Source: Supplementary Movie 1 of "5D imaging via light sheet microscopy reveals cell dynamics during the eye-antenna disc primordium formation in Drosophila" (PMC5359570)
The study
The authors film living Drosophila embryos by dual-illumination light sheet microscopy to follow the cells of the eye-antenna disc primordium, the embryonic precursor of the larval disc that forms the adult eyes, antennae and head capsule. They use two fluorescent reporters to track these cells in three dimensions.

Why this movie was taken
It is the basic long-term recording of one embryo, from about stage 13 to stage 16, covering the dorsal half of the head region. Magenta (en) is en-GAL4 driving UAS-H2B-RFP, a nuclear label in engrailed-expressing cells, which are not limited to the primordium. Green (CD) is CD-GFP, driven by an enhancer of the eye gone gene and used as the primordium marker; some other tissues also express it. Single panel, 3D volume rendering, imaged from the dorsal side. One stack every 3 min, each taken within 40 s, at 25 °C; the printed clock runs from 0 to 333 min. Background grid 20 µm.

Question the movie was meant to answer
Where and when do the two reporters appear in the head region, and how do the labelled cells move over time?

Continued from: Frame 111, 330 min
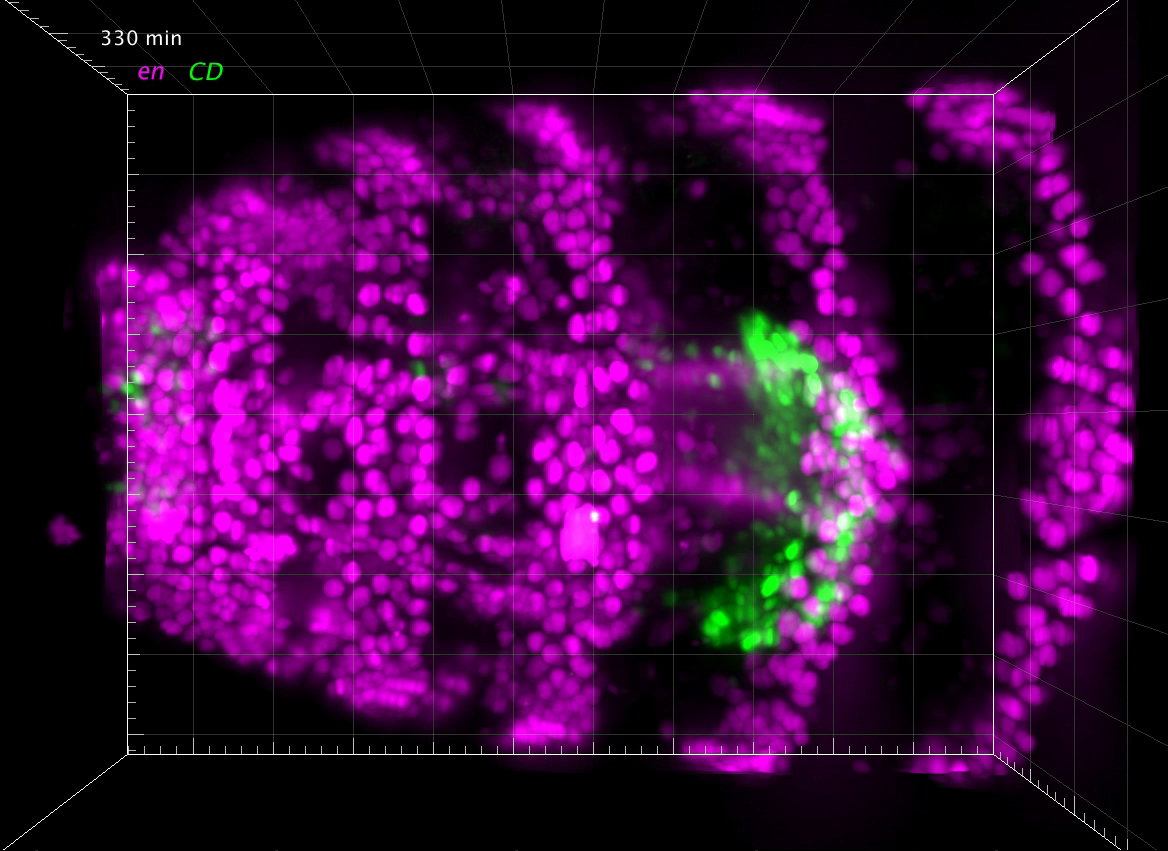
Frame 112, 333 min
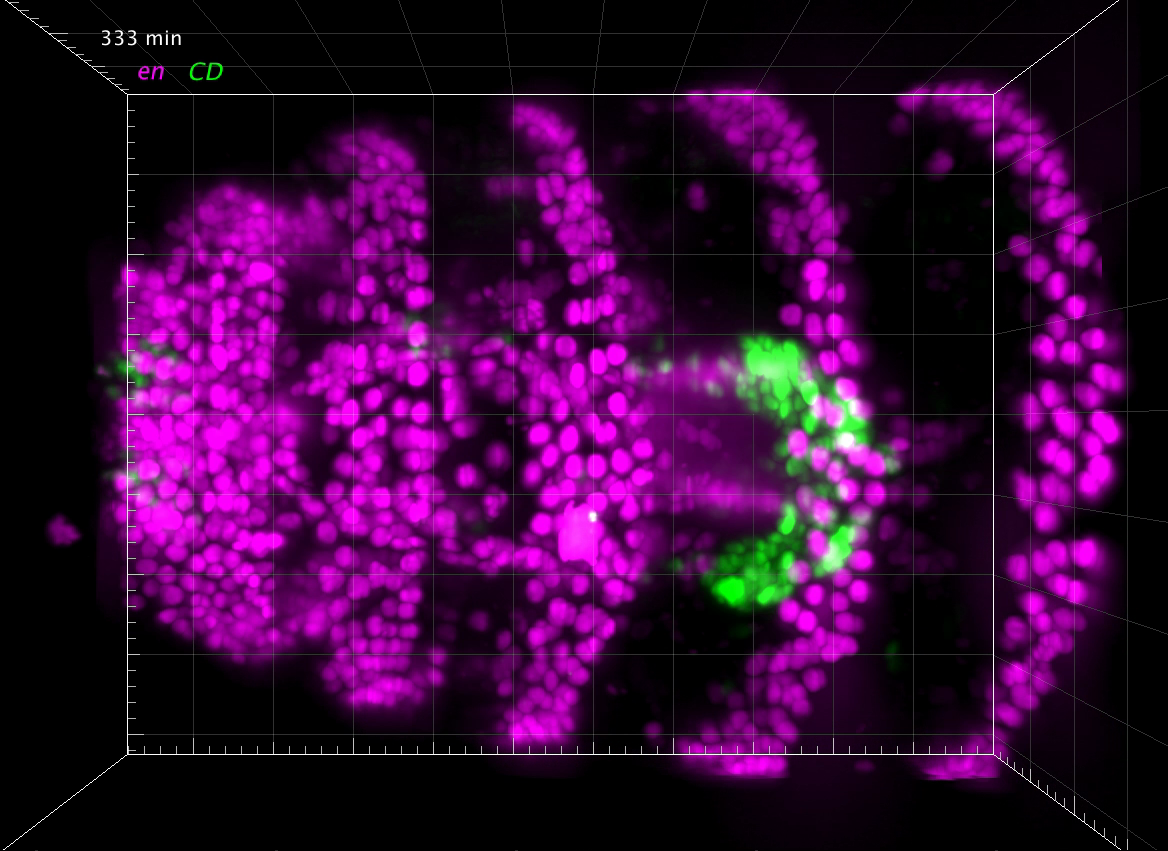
Muscle twitching probably brings the embryo into a more level pose, and the eye-antenna disc primordium again reads as two compact arms beside the foregut. The crescent at 330 min has opened: the medial CD-GFP haze is largely gone, the foregut shows between the arms, and their lateral clusters are roughly 15 µm closer together. Because both sides shift inward, a simple roll is not enough; contraction or a change in tilt may contribute. Row nuclei that looked crowded at 330 min are now separate, so movement during that stack probably helped create the crescent.

The arms still converge posteriorly beneath the fifth en-positive row, where individual double-positive cells persist. This favours en expression in part of the primordium, without excluding overlap in depth. Rows four to six gain at most a few micrometres, so epidermal advance remains stalled. CD-GFP at the head tip again forms two compact clusters either side of the midline, as in earlier level poses, possibly paired sensory tissue separate from the primordium.

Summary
Dorsal closure and head involution reshape the embryonic head: epidermis slides forward over it while internal tissues retreat, leaving the eye-antenna disc primordium deep beside the foregut. En-positive rows extended from the flanks toward the dorsal midline from about 0 to 126 min, and most midline gaps closed by 192 min. The foremost row, labelled dorsal ridge by the authors, swept forward fastest at about 132-147 min (roughly 3 µm/min). It covered paired strings of dim en-positive primordium nuclei at about 138-144 min, while the probable clypeolabrum moved steadily backward. The leading margin nearly stalled by 216 min, and the first two rows compacted into a cap around a centre that filled by 228 min, possibly the frontal sac entrance.

Faint CD-GFP cells flanked the clypeolabrum from about 186-192 min, formed converging arms by 228 min and a bright V by 264 min, and retreated with the clypeolabrum/foregut region until 288 min. From about 279-282 min, abrupt shifts and rolls, probably muscle-driven, increasingly dominated. Epidermal advance stalled by 330 min, with two compact primordium arms remaining at 333 min.

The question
The movie answers this largely, if the faint signals are counted. H2B-RFP appears early in the flank epidermis (0-42 min) and strengthens in the anterior head from about 57 min. Paired en-positive primordium nuclei move forward and dorsally (96-126 min) before the dorsal ridge covers them. CD-GFP marks faint involuted primordium cells from about 186-192 min, two arms by 228 min, and brightens from about 250 to 333 min across many poses. A separate pair of CD-GFP spots farther back (both flanks from about 108 min) and paired clusters at the head tip (clear from about 273-279 min) are probably other tissues.

Onset of CD-GFP expression is not settled by eye, because overlying epidermis, depth and reporter delay can hide it; the authors' tracks place the first CD-GFP in an en-expressing primordium cell at 78 min. Segmental origins cannot be read from this view, and rolling obscures true migration after about 279 min.

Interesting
First, cells positive for both reporters appear beside the clypeolabrum by 186-192 min, in a gap between epidermal rows, and recur where the arms converge (279-333 min). They are probably en-expressing primordium cells, as the authors' tracks also indicate. I am fairly sure, though overlap remains possible for single cells beneath a row. Single optical sections with a nuclear CD reporter and Engrailed staining would test it, and lineage tracing would show their fate.

Second, the CD-GFP arms retreat with the foregut region and swing with it during rolls, while epidermis slides past. This suggests mechanical attachment to internal tissue. I am fairly sure they move together, less sure of direct attachment. Membrane imaging and laser cuts between them could test it.

Third, rows near the midline change from single file (126 min) to bands several cells wide (168-228 min). Cells probably relax and rearrange after closure; no divisions were resolved. The widening is clear, its cause uncertain. Membrane-labelled tracking would separate intercalation, shape change and division.

